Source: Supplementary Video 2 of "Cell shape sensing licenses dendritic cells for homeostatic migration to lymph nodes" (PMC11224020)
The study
The authors squeeze dendritic cells, immune cells that patrol tissues, between two surfaces held a set distance apart by micropillars, and test how imposed shape change affects gene expression and movement.

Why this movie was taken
It follows a reporter for the chemokine receptor CCR7 in living cells. The cells are unstimulated (immature) dendritic cells grown from bone marrow of CCR7-GFP knock-in mice; GFP reports CCR7 expression. Three columns show confinement at 4 µm (left), 3 µm (middle) and 2 µm (right). Top row: transmitted light (gray, corrected for bleaching) with GFP in green. Bottom row: GFP alone in false colors, from dark blue (low) to warm colors (high), smoothed with a median filter. The printed clock is in minutes, from 40 to 760 min; 241 frames, so about 3 min apart if evenly spaced. What time zero marks is not stated. No scale bar is visible in the frames seen.

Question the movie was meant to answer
Does the GFP signal in the cells change over time under confinement, and does confinement height matter?

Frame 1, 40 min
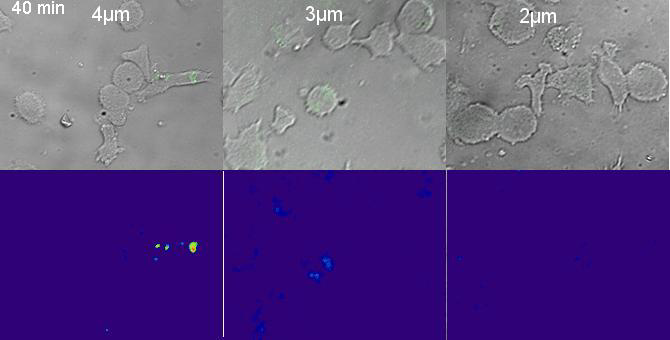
Immature dendritic cells patrol peripheral tissues, sampling material and squeezing through narrow gaps. They normally express little CCR7; when they mature, they raise it, and the receptor lets them follow CCL21 and CCL19 into lymphatics and on to lymph nodes. Here no microbial stimulus is given, so the test is whether squeezing alone can switch the gene on. Each lower ceiling should flatten the cell and, at some height, its nucleus, the stiffest large part. In other cell types, stretching the nuclear envelope activates the lipid enzyme cPLA2, a plausible route from shape to signalling, though this movie cannot show it.

At 40 min the cells are mostly CCR7-reporter low at all three heights. They spread as rounded discs with ruffled edges or extend into elongated and branched forms, as expected of motile cells. At 4 µm, one elongated cell holds a few intense compact spots while its neighbours stay dark; such spots may be autofluorescent endolysosomes or ingested material rather than new reporter. At 3 µm several cells carry faint, patchy signal, and at 2 µm almost none is detectable. Because GFP must be transcribed, translated and folded, any response to confinement would lag, so this is close to a baseline for each height.

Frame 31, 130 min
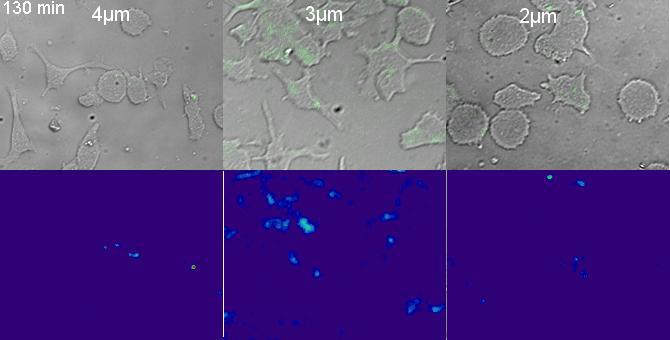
The dendritic cells at 3 µm are beginning to show more CCR7 reporter, while those at 4 µm and 2 µm have hardly changed. The rise is modest until about 85 min, then patchy signal appears in more cells and strengthens through 130 min. One initially rounded cell elongates by 70 min, and its two patches then brighten to about 100 min and are still there at 130 min, suggesting reporter gain within a cell. Cells also crowd into this field, but the area with reporter grows about sixfold while the area covered by cells grows only about 1.5-fold, so arrival alone does not explain it unless newcomers already report more. The delay fits new transcription and GFP maturation, probably triggered by the squeeze, though this movie does not show the trigger.

At 4 µm, cells keep crawling and extending long processes, but signal remains in small spots that travel with them, supporting the vesicle interpretation over widespread induction. At 2 µm, several cells stay as rounded discs, and from about 85 min cells at the field's edge hold a few compact dots. One spread cell gains only faint patches, perhaps because stronger compression impairs motility and the response.

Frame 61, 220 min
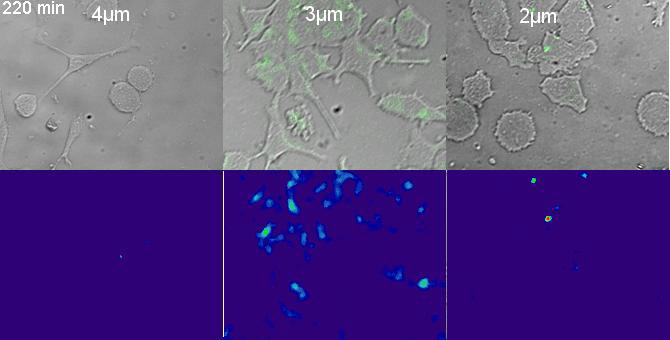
The dendritic cells at 3 µm keep raising CCR7 reporter, and the gap between the heights widens. Signal shifts with the moving cells, but from about 175 min more patches are present and the strongest are brighter. By 220 min, reporter occupies broad regions of several clustered cells and a spread cell outside the cluster, which fits continued synthesis. Crowding and overlap still inflate the total. One small reporter-carrying cell comes to lie against a branched neighbour, is a compact rounded body by about 205 min, and by 220 min is covered in round blebs. That looks more like the blebbing of a dying cell than ruffling, so not every reporting cell stays healthy.

At 4 µm, a spot in one of two touching round cells peaks near 160 min, then almost vanishes while both cells remain. That probably reflects a vesicle moving out of focus or being degraded, not sustained expression.

At 2 µm, most discs hold position and stay dark, and the spread cell's faint patches do not build up. Yet another cell stretches and retracts, and a reporter-positive cell passes through near 190 min, so strong compression does not abolish motility or exclude expression. The intense dots in the upper cells remain punctate.

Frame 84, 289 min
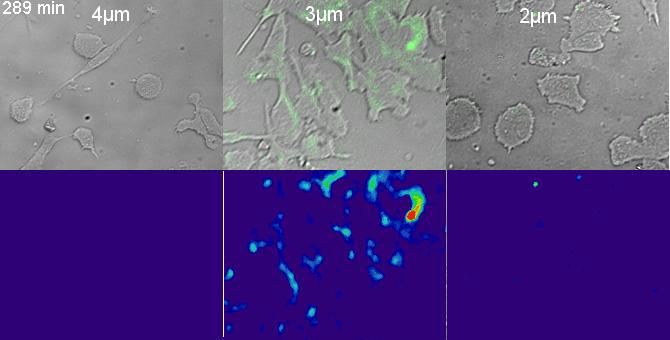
The strongly reporting dendritic cell now at 3 µm is probably an immigrant rather than one that switched CCR7 on in view. It is absent at 265 min, enters at the field's edge already bright at 268 min, and is still bright at 289 min, too abrupt for local GFP synthesis. Its signal spans a broad curved region with a peak at one end, unlike isolated vesicles, and shows how unevenly cells express the reporter. Resident cells mostly redistribute their patches, with little clear net rise. The blebbing cell breaks up from about 240 min into clusters and single round bodies scattered among its neighbours, as in apoptotic fragmentation, though no death marker is shown.

At 4 µm, the paired round cells part as one elongates and crawls off on a thin tether; a passing cell carries only discrete spots, so induction remains unseen. At 2 µm, the brightest spot travels in an elongated, motile cell from about 229 min and is out of view by 238 min, so the later drop reflects departure, not shutdown. The resident discs stay dark.

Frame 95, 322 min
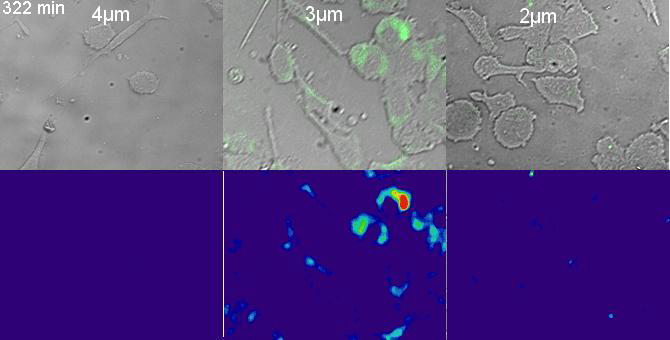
The dendritic cells at 3 µm keep CCR7 reporter on as their crowd thins. The strong expresser stays bright for the whole interval, its signal curving around a dimmer centre, possibly the nucleus. This persistence argues against a passing flash or vesicle. A neighbour moves toward it and rounds up, while its patch becomes broader and somewhat brighter. That could be continued GFP synthesis, or existing GFP gathered into a thicker cell. Other cells leave, so the fewer scattered patches by 322 min reflect emigration, not gene shutdown.

At 2 µm, one cell sends out a bulbous body by 295 min, on a process that lengthens and thins until about 310 min, and others crawl in among the upper cells. This weakens my earlier suggestion that poor motility explains the weak response: these cells move well yet carry at most isolated dots, and the resident discs stay dark. Several 4 µm cells also leave, and those remaining show no sustained reporter.

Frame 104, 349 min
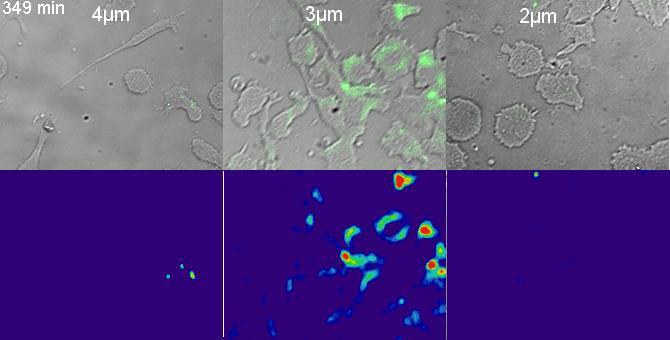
The dendritic cells at 3 µm now include several strong CCR7 expressers, mostly because cells already carrying reporter crawl in. One enters bright around 331 min, stretches into a band by 340 min and pushes in among the residents, while another appears at the opposite edge and is gone by 340 min. These arrivals have presumably been under the same ceiling, so they suggest induction well beyond this field, though not in every cell, since dim ones persist beside them. In the earlier strong expresser, reporter gathers from an arc into a cap at one side of the rounded cell, leaving the rest dim, so its local brightness reflects redistribution. Its rounded neighbour keeps a steady ring around a dim centre, consistent with a flattened nucleus displacing reporter-containing cytoplasm.

At 4 µm, a lobed cell arrives with intense signal that resolves into a few separate dots, again more like vesicles than broad expression. At 2 µm, a cell with dots crawls through and leaves, and an elongated cell retracts its process and rounds up; the resident discs stay dark.

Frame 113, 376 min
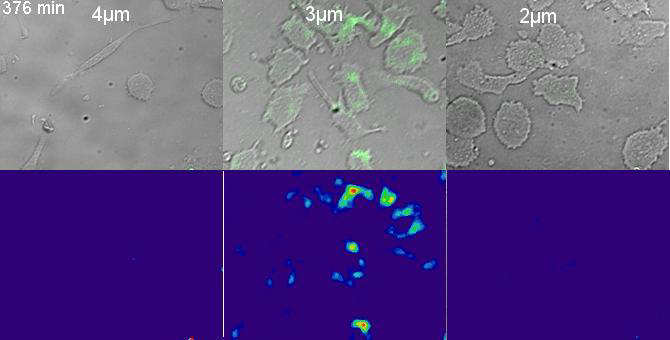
The 3 µm dendritic cells lose overall CCR7 reporter from view because strong expressers crawl away, not because they switch the gene off. The expresser with its signal in a cap opens again into a bright ring around a dim centre between about 355 and 361 min, then crawls almost out of view by 370 min, so the same cell can turn an arc into a patch and back. The band-shaped cell, or a neighbour it crosses, streams to the opposite end of the group, elongating and re-spreading while still bright. Cells with this reporter therefore remain highly motile. The best resident control is the dimmer ring-shaped expresser, which holds its place and its signal around a dim centre throughout: sustained expression, with no clear further rise. Dim cells persist, including a long tubular one, so the response stays uneven.

At 4 µm, the lobed cell carries its dots out of view by about 367 min, leaving the central residents dark; an intense spot then appears at the field's edge. At 2 µm, a cell with a long process appears to thread between residents and emerge stretched by 376 min, while one disc becomes oval. None gains broad reporter, so active deformation and crawling alone do not suffice.

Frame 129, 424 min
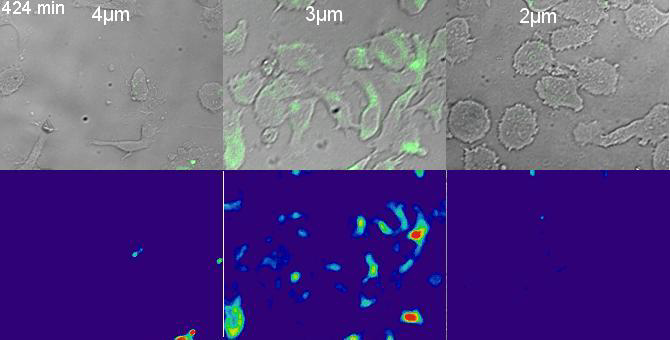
The 3 µm dendritic cells regain CCR7 reporter in view because expressers crawl back in, supporting migration rather than shutdown as the cause of the earlier drop. A bright pair enters and moves through between about 400 and 415 min. By 424 min a large cell has arrived with signal across its visible body, as expected of cytoplasmic GFP, and another is compact and intense. A strong expresser near the ring-shaped resident spreads, then re-compacts against it, so some brightening probably reflects thickness. That resident keeps its arc around a dim centre, now about 100 min after it rounded up, without a clear further rise.

At 4 µm, a smooth disc roughens by 385 min and leaves a compact body tethered to a departing piece by 400 min. Two cells separating, or one tearing, could explain this. Its small spot brightens, then fades by 424 min, unlike sustained expression. A ruffled cell at the field's edge keeps one intense spot throughout, and from about 415 min broader signal spreads beside it, so stronger CCR7 expression may be possible here too. At 2 µm, cells slide past one another while the resident discs stay dark.

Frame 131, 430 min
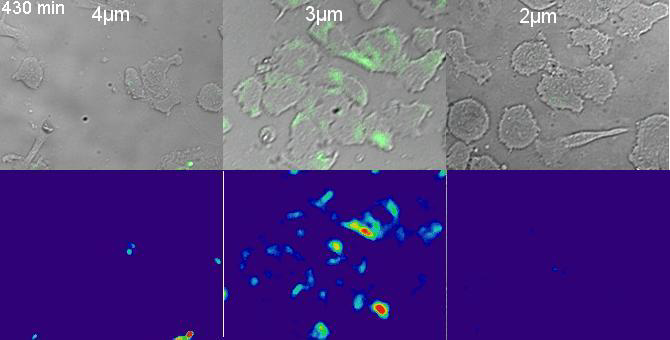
The strongest CCR7-reporter cells at 3 µm are being carried around by fast crawling, with no clear new induction. One bright expresser slides along the edge of the ring-shaped resident, stretching as it goes and covering about one cell width in six minutes while keeping its signal. Such speed with such shape change fits amoeboid squeezing under a low ceiling. The resident keeps its arcs on both sides of a dim centre, although the touching expresser now adds to its apparent edge signal. The large uniform expresser slides along the field's edge and out of view, while the compact one advances over half a cell width and stays bright. Six minutes is too short to judge transcription.

At 4 µm, a thin elongated cell shortens and meets a second, granular cell, and together they make a broad ruffled area against the small oval cell. These carry only discrete dots, while the ruffled cell at the edge keeps its intense spot and some broader signal. At 2 µm, a stretched cell draws into a slender spindle, separating from a neighbour; it and the resident discs remain dark.

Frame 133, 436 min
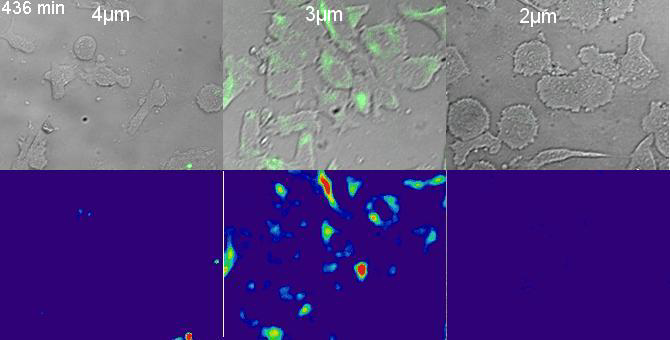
The 3 µm dendritic cells make the resident's CCR7 reporter easier to read, because the neighbour that confused it crawls off. That bright expresser detaches from the ring-shaped resident by 433 min and stretches into a strand at the group's edge by 436 min, still bright. The resident, now uncovered, shows uneven reporter around a dim centre, so this signal is its own. The compact expresser advances nearly a cell width with its intensity kept. Others enter from two sides already reporting, and one at the edge is probably the large expresser returning. Six minutes favours traffic, not new synthesis.

At 4 µm, the broad ruffled area resolves into two separating cells. The small oval cell rounds up into a smooth disc within three minutes and shifts several micrometres to tens of micrometres at most, keeping its faint dots, as vesicles would. Its smooth outline shows no protrusions, so it may be drifting or pushed rather than crawling.

At 2 µm, one cell crawls down into a bottle shape, another squeezes between resident discs, and two neighbours press into one outline. All lack detectable sustained reporter.

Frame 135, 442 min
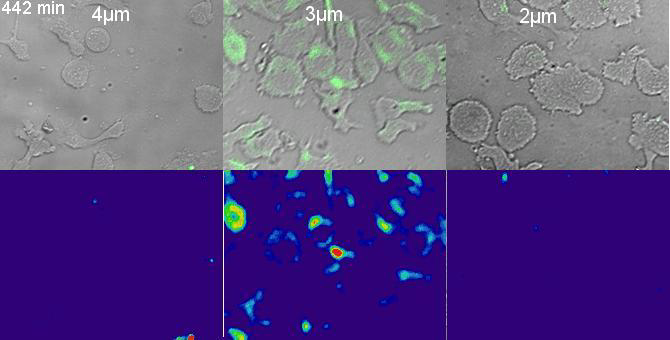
The 3 µm dendritic cells bring a strong CCR7 expresser back into view. A large bright cell pushes in at the edge of the group, is lobed at 439 min and rounds up by 442 min with reporter filling its visible body around a dimmer centre. It is probably the large expresser that slipped out at the same edge around 430 min, so one cell can look uniform or ring-like as it reshapes. The dim centre fits cytoplasmic GFP displaced by a flattened nucleus, though another organelle could do the same. The strand-shaped expresser crawls mostly out of view, while the compact one moves inward, still intense. The ring-shaped resident's signal shifts into two bands, and one brightens slightly, within its usual fluctuation. A dim neighbour shows a faint broken ring as it rounds, probably low-level reporter redistributing rather than new synthesis.

At 4 µm, one irregular cell rounds up as its companion elongates; away from the edge only dots remain.

At 2 µm, a small reporter patch enters with a cell at the field's edge, while the spindle leaves. A boundary reappears inside the broad joined outline, so those neighbours were pressed together, not fused; they and the resident discs stay dark.

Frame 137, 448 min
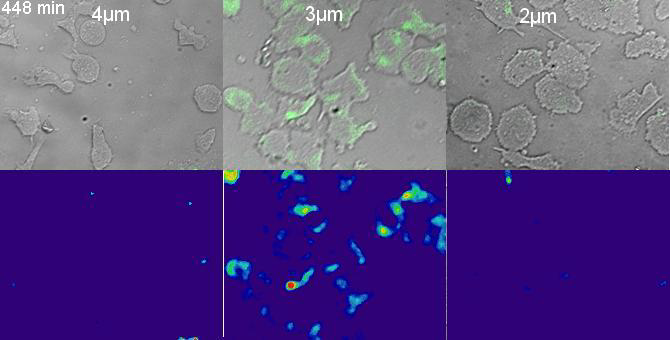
The 3 µm dendritic cells keep their CCR7 reporter while changing shape quickly, so the new pattern is mostly redistribution. The most intense expresser stretches from a compact form into a strand within six minutes and crawls away from the residents. Its brightest point leads while a dimmer tail trails behind, so its GFP may be concentrated in a thicker part of the cell, or bright vesicles may add to it. The large rounded expresser crawls almost out of view, still bright, as a cell with a horseshoe of signal enters behind it. Another expresser presses against the two-banded resident and extends its apparent signal. The dim neighbour's broken ring fades to scattered traces although the cell remains, supporting redistribution over new synthesis there.

At 4 µm, cells lengthen and round up while holding only dots; the bright dots at the edge mostly leave view.

At 2 µm, the pressed pair now slide apart as two cells, confirming they had not fused. A faint patch in one at 445 min weakens by 448 min, so it is not sustained induction.

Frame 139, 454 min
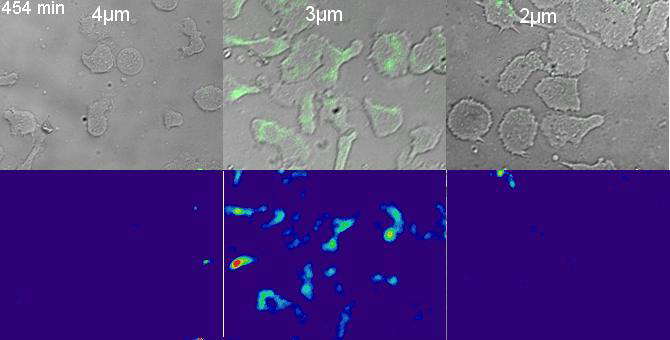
The 3 µm dendritic cells show that CCR7 reporter travels with each cell as it deforms, so this interval is again mostly movement rather than new synthesis. The most intense expresser crawls outward with its bright end leading and its tail shortening, while the horseshoe cell passes it in the opposite direction. The horseshoe keeps its dim centre throughout, as expected if a nucleus displaces the GFP-rich cytoplasm. The expresser that was pressing on the two-banded resident slides off and crosses toward other cells, its signal becoming dumbbell-shaped with a narrow waist, probably where the cell is thin. The uncovered resident retains an arc with a compact peak, confirming that this signal is its own.

At 4 µm, two rounded cells come to lie side by side without broad reporter. At 2 µm, a spread cell crawls toward a resident disc and draws out a tail, still dark. The cell at the field's edge keeps its compact spots for about 12 minutes, so reporter-like signal is rare there but not absent.

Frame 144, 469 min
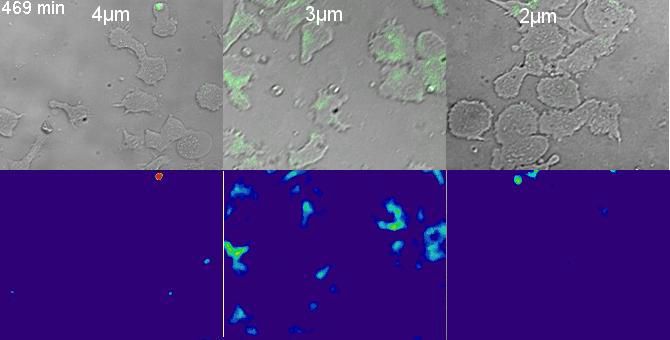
The 3 µm dendritic cells keep CCR7 reporter in residents and migrants alike, while their group thins as expressers crawl away. The dumbbell-shaped expresser appears to contract, cross the field and branch into a Y, reaching the edge by about 466 min. Its peak rises and falls as it reshapes and its reporter spreads out by 469 min, as expected if local thickness sets the brightness. The ring-shaped resident holds its place while its compact peak spreads into a hook along the cell margin, so GFP redistributes with no clear gain. A neighbour beside it also carries reporter around a dim centre, again consistent with cytoplasm displaced by a flattened nucleus.

At 4 µm, an extremely intense, smooth round body appears against a cell at the field's edge. It is far smaller than a cell and even throughout, more like debris or an apoptotic body than CCR7 expression. A smooth, dark disc moves several cell widths without protrusions, so neighbours probably push it. It also grows about 15% wider, and by 469 min its granules sit to one side of a clear blister, which suggests a swelling, failing cell rather than a healthy migrant.

At 2 µm, cells crawl in and press against residents without gaining reporter; the edge spots persist but stay punctate.

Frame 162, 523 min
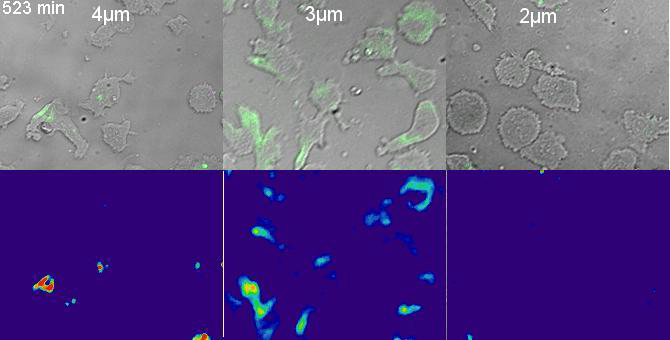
The 4 µm dendritic cells now include one that looks like a genuine strong CCR7 expresser. It is not in view at 517 min, crawls in already bright at about 520 min, and by 523 min shows intense signal across much of its body, around a dim gap. Another cell enters around 478–487 min with a crescent that breaks into dots as it moves and reshapes, and from about 505 min an intense spot with some broader signal is again present at the field's edge. High CCR7 is therefore possible at 4 µm, perhaps through spontaneous maturation, which is known in bone marrow cultures, so height seems to change how common expression is. The intense round body crosses the field lying against the outsides of several cells and stays a smooth ball, so it is probably debris, not a cell's reporter.

At 3 µm, the apparent ring-shaped resident shifts slowly outward, its reporter forming a clear crescent around a dim centre from 505 min. A ragged central cell keeps faint patches without building up, while bright migrants pass through and a large double-peaked one arrives by 523 min.

At 2 µm, the edge spots rearrange and largely disappear by about 500 min. Cells leave, and the remaining discs stay dark.

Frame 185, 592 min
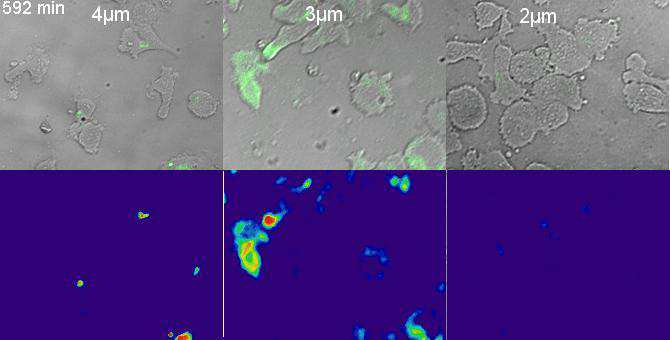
The 3 µm dendritic cells again empty and refill the field with CCR7 expressers, so the dip and rebound in reporter reflect traffic rather than the gene switching off and on. The double-peaked migrant is gone by 535 min and the crescent-bearing cell by 547 min; only faint patches cross the middle near 568 min. Bright cells then enter, and by 592 min one carries broad signal while an elongated neighbour concentrates its signal at one end, probably where it is thicker. A cell at the field's edge stays bright from about 535 min, the best evidence here for sustained expression. A ruffled round cell has only a faint broken ring, so the response remains uneven this late.

At 4 µm, reporter reaches its highest extent of the movie. A second strong expresser crosses beside the first at 526–532 min, with several bright patches, and both are gone by 535 min. A large ruffled cell at the field's edge shows broad signal around its intense spot at about 550–574 min, and a bright elongated cell crawls in near 559 min and leaves by 580 min. Strong CCR7 expression is therefore uncommon at 4 µm but not unique to one cell. The resident disc keeps one small spot.

At 2 µm, a stretched cell shows a modest patch at 547 min and another at the edge near 568 min, but by 592 min the crowding cells are nearly dark, so contact and active crawling still do not bring broad reporter.

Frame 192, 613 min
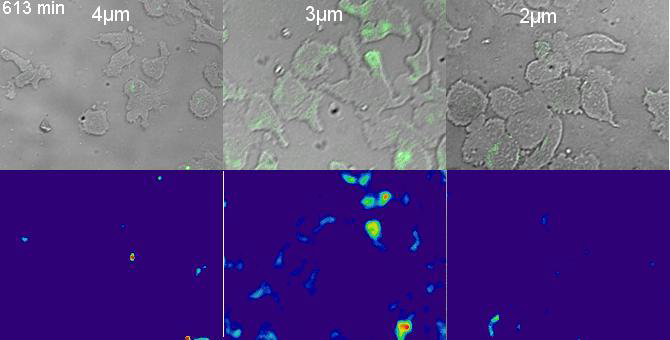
The 3 µm dendritic cells keep CCR7 reporter as strong and weak expressers change places, so this interval is again mainly traffic. The broad expresser crawls out of view by about 604 min, while its elongated neighbour crosses half the field with its intense end intact. Its dimmer body extends ahead and the bright end trails, so GFP probably concentrates in a thick rear. An expresser at the field's edge stays bright as its horseshoe condenses into a compact patch, which suits retention and reshaping better than new synthesis. From about 607 min many cells with faint, broad reporter crowd in, suggesting graded rather than all-or-none expression.

At 4 µm, the intense cell at the edge mostly leaves; the motile residents carry only compact spots.

At 2 µm, a cell enters around 598 min with a patch that persists and becomes a curved band by 613 min, perhaps modest CCR7 expression, though bright vesicles remain possible. Its crowded neighbours stay nearly dark.

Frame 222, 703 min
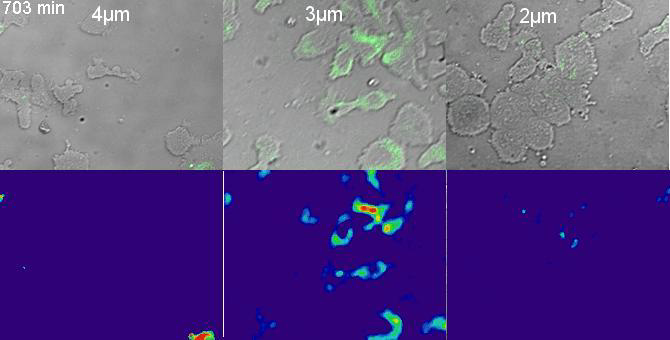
The 3 µm dendritic cells again lose and regain CCR7 reporter as expressers cross the field: bright cells pass at 628–643 min, few remain near 658 min, and by 703 min several reporting cells crowd together. One has reporter looping around a dim centre, while their overlap probably adds to the peak. The edge expresser appears to stay throughout. Its compact patch opens into a horseshoe by 643 min, dims at 658 min, then returns as a ring and a crescent. Reshaping and partial exit from view explain this better than the gene switching off and on. Beside it a large round disc stays for the whole interval with only faint signal, so two neighbours under one ceiling differ lastingly in CCR7 reporter.

At 4 µm, intense dots travel through otherwise dark cells, but by about 700 min a cell at the edge shows broad, intense signal, where a strong expresser was seen earlier. It may be the same cell returning.

At 2 µm, a stretched cell carries a bright patch at 628 min, and another carries a crescent at 673–688 min before nearing the edge. Around 673–690 min several other cells carry granular patches too, and reporter in this field rises to roughly two to three times its earlier low level. This strengthens the case for late, occasional expression, yet the main resident disc stays in place and dark.

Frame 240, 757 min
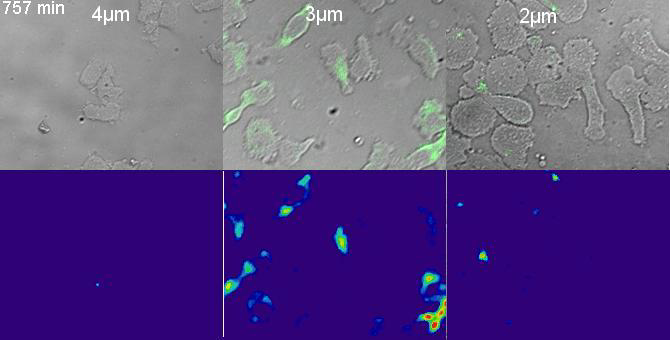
The 3 µm dendritic cells end this stretch with several CCR7 expressers again in view, after another turnover by migration. The long-lived edge expresser slides out of view by about 709 min, still bright when last seen, which ends the longest record of sustained expression here at nearly three hours; its dim disc-shaped neighbour never caught up. A ring-shaped expresser, brighter on one side of a dim centre, is present at 712 min and bright cells pass through until 730 min. By 739 min the cells filling the field carry only faint patches, so the response is still uneven this late. By 757 min several cells report at once, including a dumbbell-shaped one and a very bright one at the edge, too fast for new GFP synthesis to explain.

At 4 µm, intense signal reappears at the same edge at 739–748 min, perhaps one expresser returning, but the residents end nearly dark.

At 2 µm, an elongated cell crawls beneath its neighbours with an intense patch at its narrow leading end from 739 to 757 min. Its dark body favours clustered vesicles over broad cytoplasmic GFP, and the main resident disc stays dark.

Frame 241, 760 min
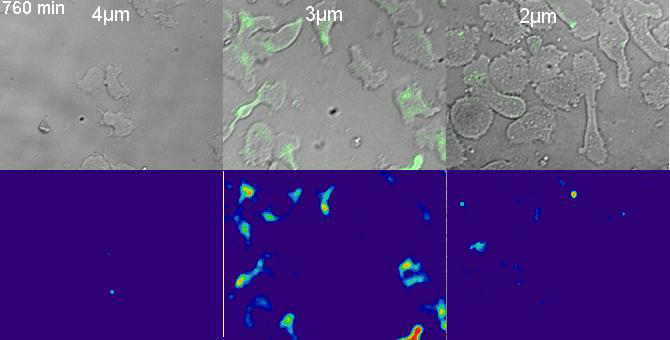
The 3 µm dendritic cells finish the movie with CCR7 reporter in many cells, and the changes over these last three minutes are again traffic and reshaping, since GFP cannot build up this fast. One expresser crawls away from its dim companion, its signal concentrated in the trailing end. Another expresser opens from a compact patch into a loop around a dim centre, and the brightest cell mostly leaves. A patch now sits where a ragged cell was nearly dark, through arrival or redistribution.

At 4 µm, the clustered cells separate, carrying only a tiny dot. At 2 µm, the elongated cell broadens its front and its intense patch spreads into a dimmer, granular one, fitting dispersing vesicles or thinning cytoplasm. The main resident disc stays dark.

Overall, sustained reporter is commonest at 3 µm and rare at 4 and 2 µm, suggesting an intermediate squeeze favours CCR7 expression. With one field per height and constant turnover, this movie cannot separate induction from immigration cell by cell, nor reveal the pathway.

